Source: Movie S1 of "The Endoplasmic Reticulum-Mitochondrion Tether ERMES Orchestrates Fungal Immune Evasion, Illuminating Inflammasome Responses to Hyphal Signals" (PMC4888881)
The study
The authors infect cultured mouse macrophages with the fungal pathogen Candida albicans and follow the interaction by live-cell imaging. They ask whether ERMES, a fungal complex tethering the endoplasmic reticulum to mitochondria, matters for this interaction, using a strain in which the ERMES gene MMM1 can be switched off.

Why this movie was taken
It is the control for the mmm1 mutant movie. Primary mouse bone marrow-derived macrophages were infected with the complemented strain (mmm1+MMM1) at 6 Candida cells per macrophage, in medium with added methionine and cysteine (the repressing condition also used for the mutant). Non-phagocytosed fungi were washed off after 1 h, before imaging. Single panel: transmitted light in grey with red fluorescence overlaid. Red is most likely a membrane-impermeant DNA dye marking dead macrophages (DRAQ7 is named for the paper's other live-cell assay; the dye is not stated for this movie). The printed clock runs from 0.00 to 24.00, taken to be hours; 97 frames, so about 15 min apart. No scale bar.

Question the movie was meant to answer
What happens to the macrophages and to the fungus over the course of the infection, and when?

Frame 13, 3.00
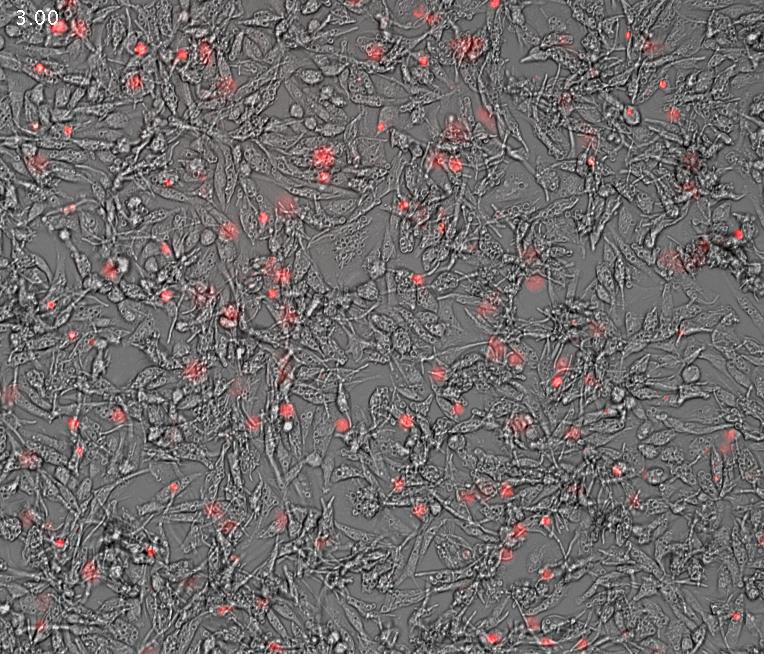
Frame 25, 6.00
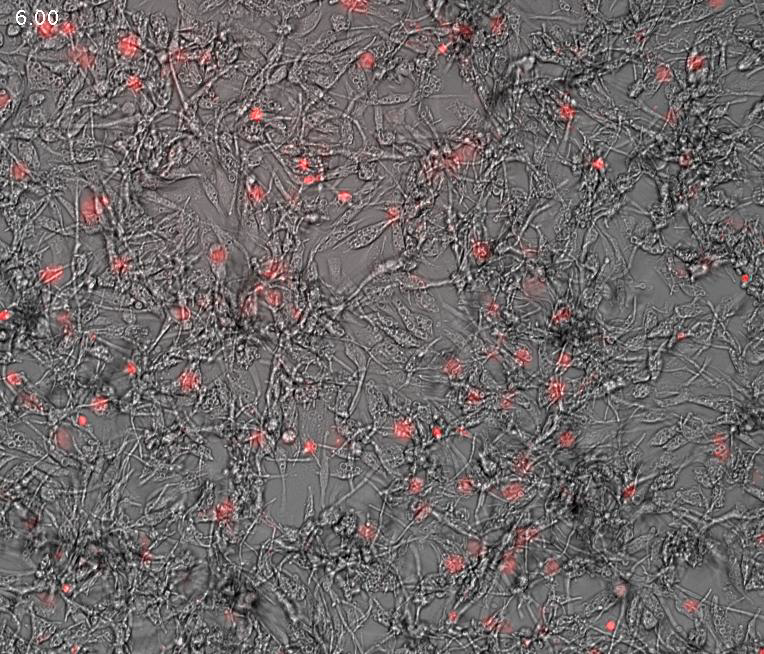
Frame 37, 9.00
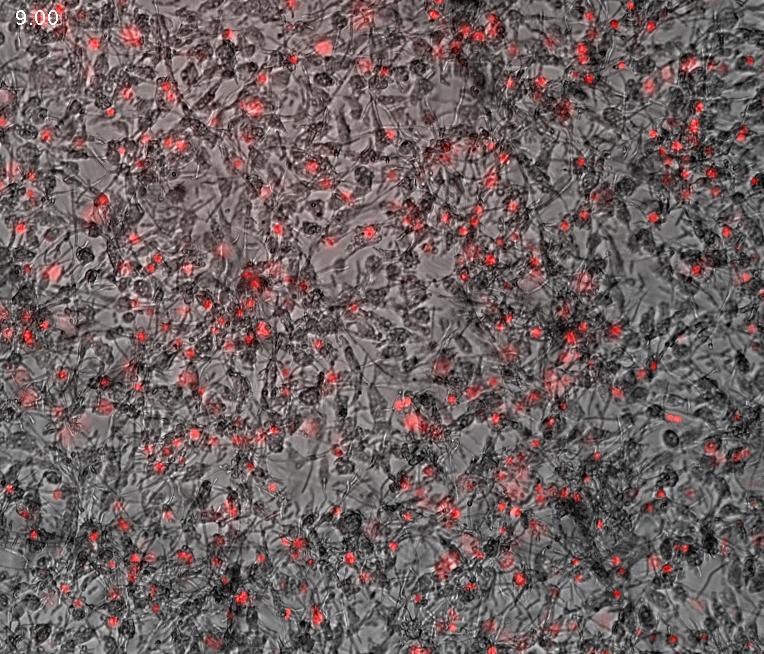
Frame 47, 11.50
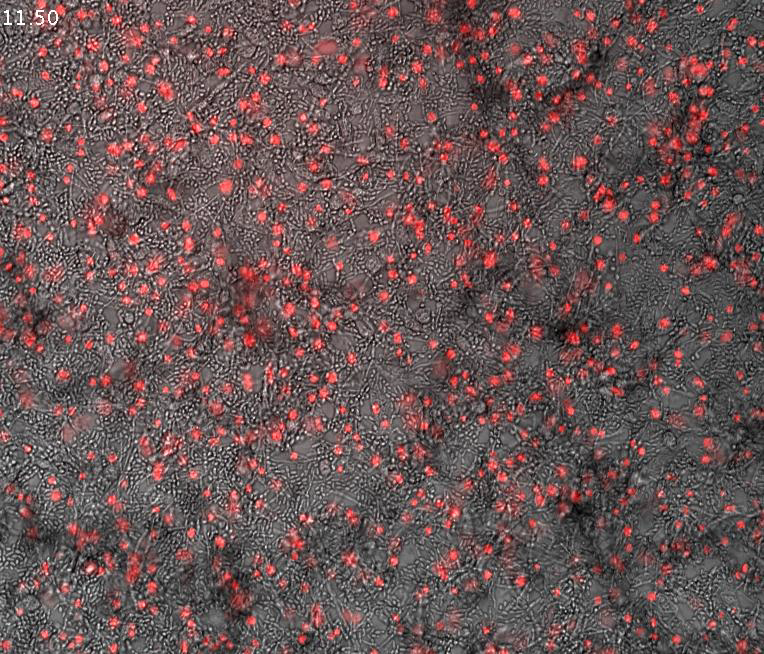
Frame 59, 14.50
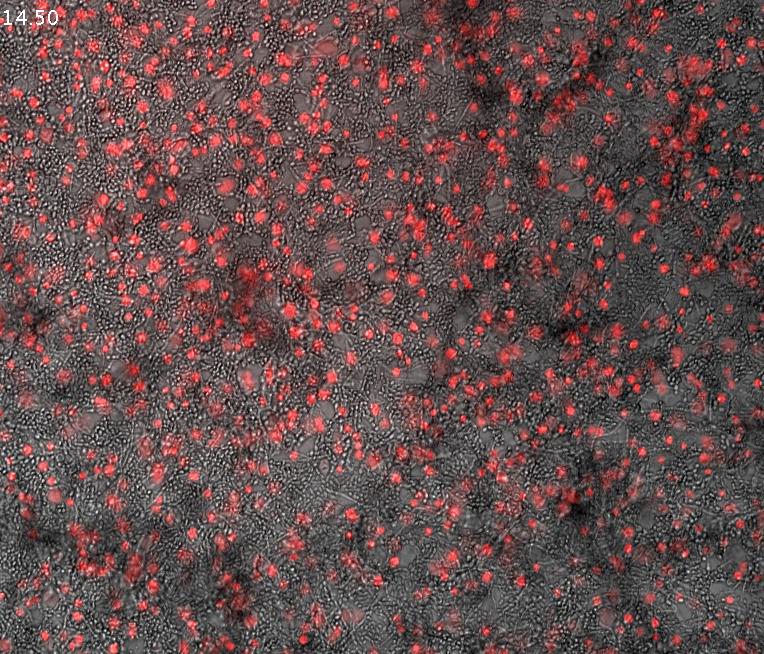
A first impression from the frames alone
Candida begins oval, yeast-like growth as the second wave of macrophage death starts, not after it. Seen: loose oval or rod-like bodies appear in formerly bare gaps from about 8 h, while dye-positive macrophages begin to climb steeply. By 10.75-11.5 h the ovals form a dense carpet with rows beside hyphae. Established: mature hyphae can bud lateral yeast, and growing Candida consumes glucose. Inference: one shared change, such as nutrient fall, crowding or quorum signals, could trigger both fungal budding and macrophage collapse, or yeast growth could itself speed glucose loss. The background does not predict a change of fungal growth form locked to the death wave. The ovals are out of focus until about 10.5 h, so their onset time is firmer than their origin.

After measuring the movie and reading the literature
Yeast-form Candida appears as macrophages begin dying en masse
In one movie, loose oval or rod-shaped fungal cells start filling the gaps between macrophages from about 8 hours, around when the second wave of macrophage death takes off, a coincidence the paper itself already states.

What cannot be claimed comes first. There is one positive movie, the fungus is out of focus when the ovals appear, nothing measures nutrients or signals, and the gap-by-gap order of yeast growth and death is mixed. The coincidence is real; its cause is untested here.

Once early deaths have levelled off, small oval and rod-shaped cells appear in bare ground between macrophages. Ten gaps were picked before any ovals. None shows them before 8.0 h and all do by 10.5 h: seven from about 8.0-8.5 h, three later, about 9.0-10.0 h. Across the field, dye-positive macrophages leave their plateau (73.8 +/- 6.9 objects) at 7.75 h and reach half of the further rise at 9.75 h. So ovals start as the wave starts, as the first reader said.

Which comes first is not settled. Against the first significant rise in red around each gap, ovals are earlier in 4 of 10, together in 1 and later in 5; against a quarter of the rise, they are earlier in 7. My automatic oval count rises weakly at a low threshold and not at all at a strict one. The focal plane also jumps at 6.25 h and back at 10.5 h, so the dramatic carpet at 10.5 h is mostly refocusing, and cells higher up could be older.

In the mutant movie 0 of 6 gaps fill with ovals by 24 h and there is no mass death, although an isolated rod or two appears. This is a fair negative control but does not isolate yeast growth as the cause, since the mutant also grows slowly. Fig. S6 shows that mutant death can still reach about 45% with Met/Cys. Two reporter movies show death but not fungus.

The finding is the authors' own. They write that yeast-form growth in the medium coincides with phase 2 death, citing this movie, and that the mutant lacks it. Fig. 2 plots the two-wave death and the colony rise at 9 and 12 h; Fig. 3 shows the second wave surviving NLRP3 inhibition. The nearest later paper that I opened, PMC7433900, attributes phase 2 to glucose starvation during extracellular replication. Yeast budding from hyphae is established.

So the observation stands, but the claim that the background does not predict it is wrong. Fungal growth starving macrophages is the published account; a shared trigger is untested, and nutrient fall as the budding cue fits poorly with biofilm data. Only an approximate onset time, from ten gaps in one field, is added.

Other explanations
(1) A shared cue (nutrient fall, crowding, quorum signal) independently triggers budding and death: about 15%; untested here. In flow biofilms, more glucose gave more dispersal and starvation gave slow dispersal (PMC2847914), which argues against nutrient fall as the budding trigger.
(2) Dying macrophages release yeast or nutrients that promote budding: about 5-10%; local death precedes ovals in 5 of 10 gaps, which permits it, but 4 of 10 show the reverse.
(3) Residual unwashed yeast multiplying: under 5%; ten gaps lack ovals in focus at 6.0 h, but yeast above the plane cannot be excluded.
(4) Macrophage debris: under 3%; at 10.5 h the bodies are uniform, chained, dye-negative and later form a continuous carpet.
(5) Focus artefact: rejected for 8.0-8.5 h, since focus is steady from 6.25 to 10.25 h; accepted for the abrupt look at 10.5 h.

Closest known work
Nearest: PMC4888881 (source; opened): same movie and same statement that yeast-form growth coincides with phase 2. Left as new: only an approximate onset, 8.0-8.5 h in 7 of 10 gaps of one field.
PMC7433900 (passages opened): Phase II death is glucose starvation, enabled by extracellular replication; its S1 Movie legend says external yeast cells increase, 'eventually leading to rapid accumulation of macrophage death', for a yeast-locked isolate. Differs: strain, and no hypha-to-yeast change.
PMC2847914 (passages opened): hyphae constitutively make lateral yeast and dispersal depends on carbon source; no macrophages.
PMC3977349 (Uwamahoro 2014, ref. 13; could not be opened): cited by the source for the same coincidence.
PMC8139900 (opening only): lateral yeast emergence and Cbk1-Ace2.

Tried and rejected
Smooth-area fraction as a gap-filling measure: near zero after the focus jump, uninformative. Strict dark-blob count: no trend where ovals are plainly visible, so it fails its positive case. Gain on reporter movies to find ovals: no usable transmitted light. Carpet at 10.5 h as onset: rejected as refocusing. Local death-versus-oval order as evidence of cause: mixed and threshold-dependent. My earlier statement that ovals follow death by 0-0.5 h is withdrawn: it rested on four gaps.

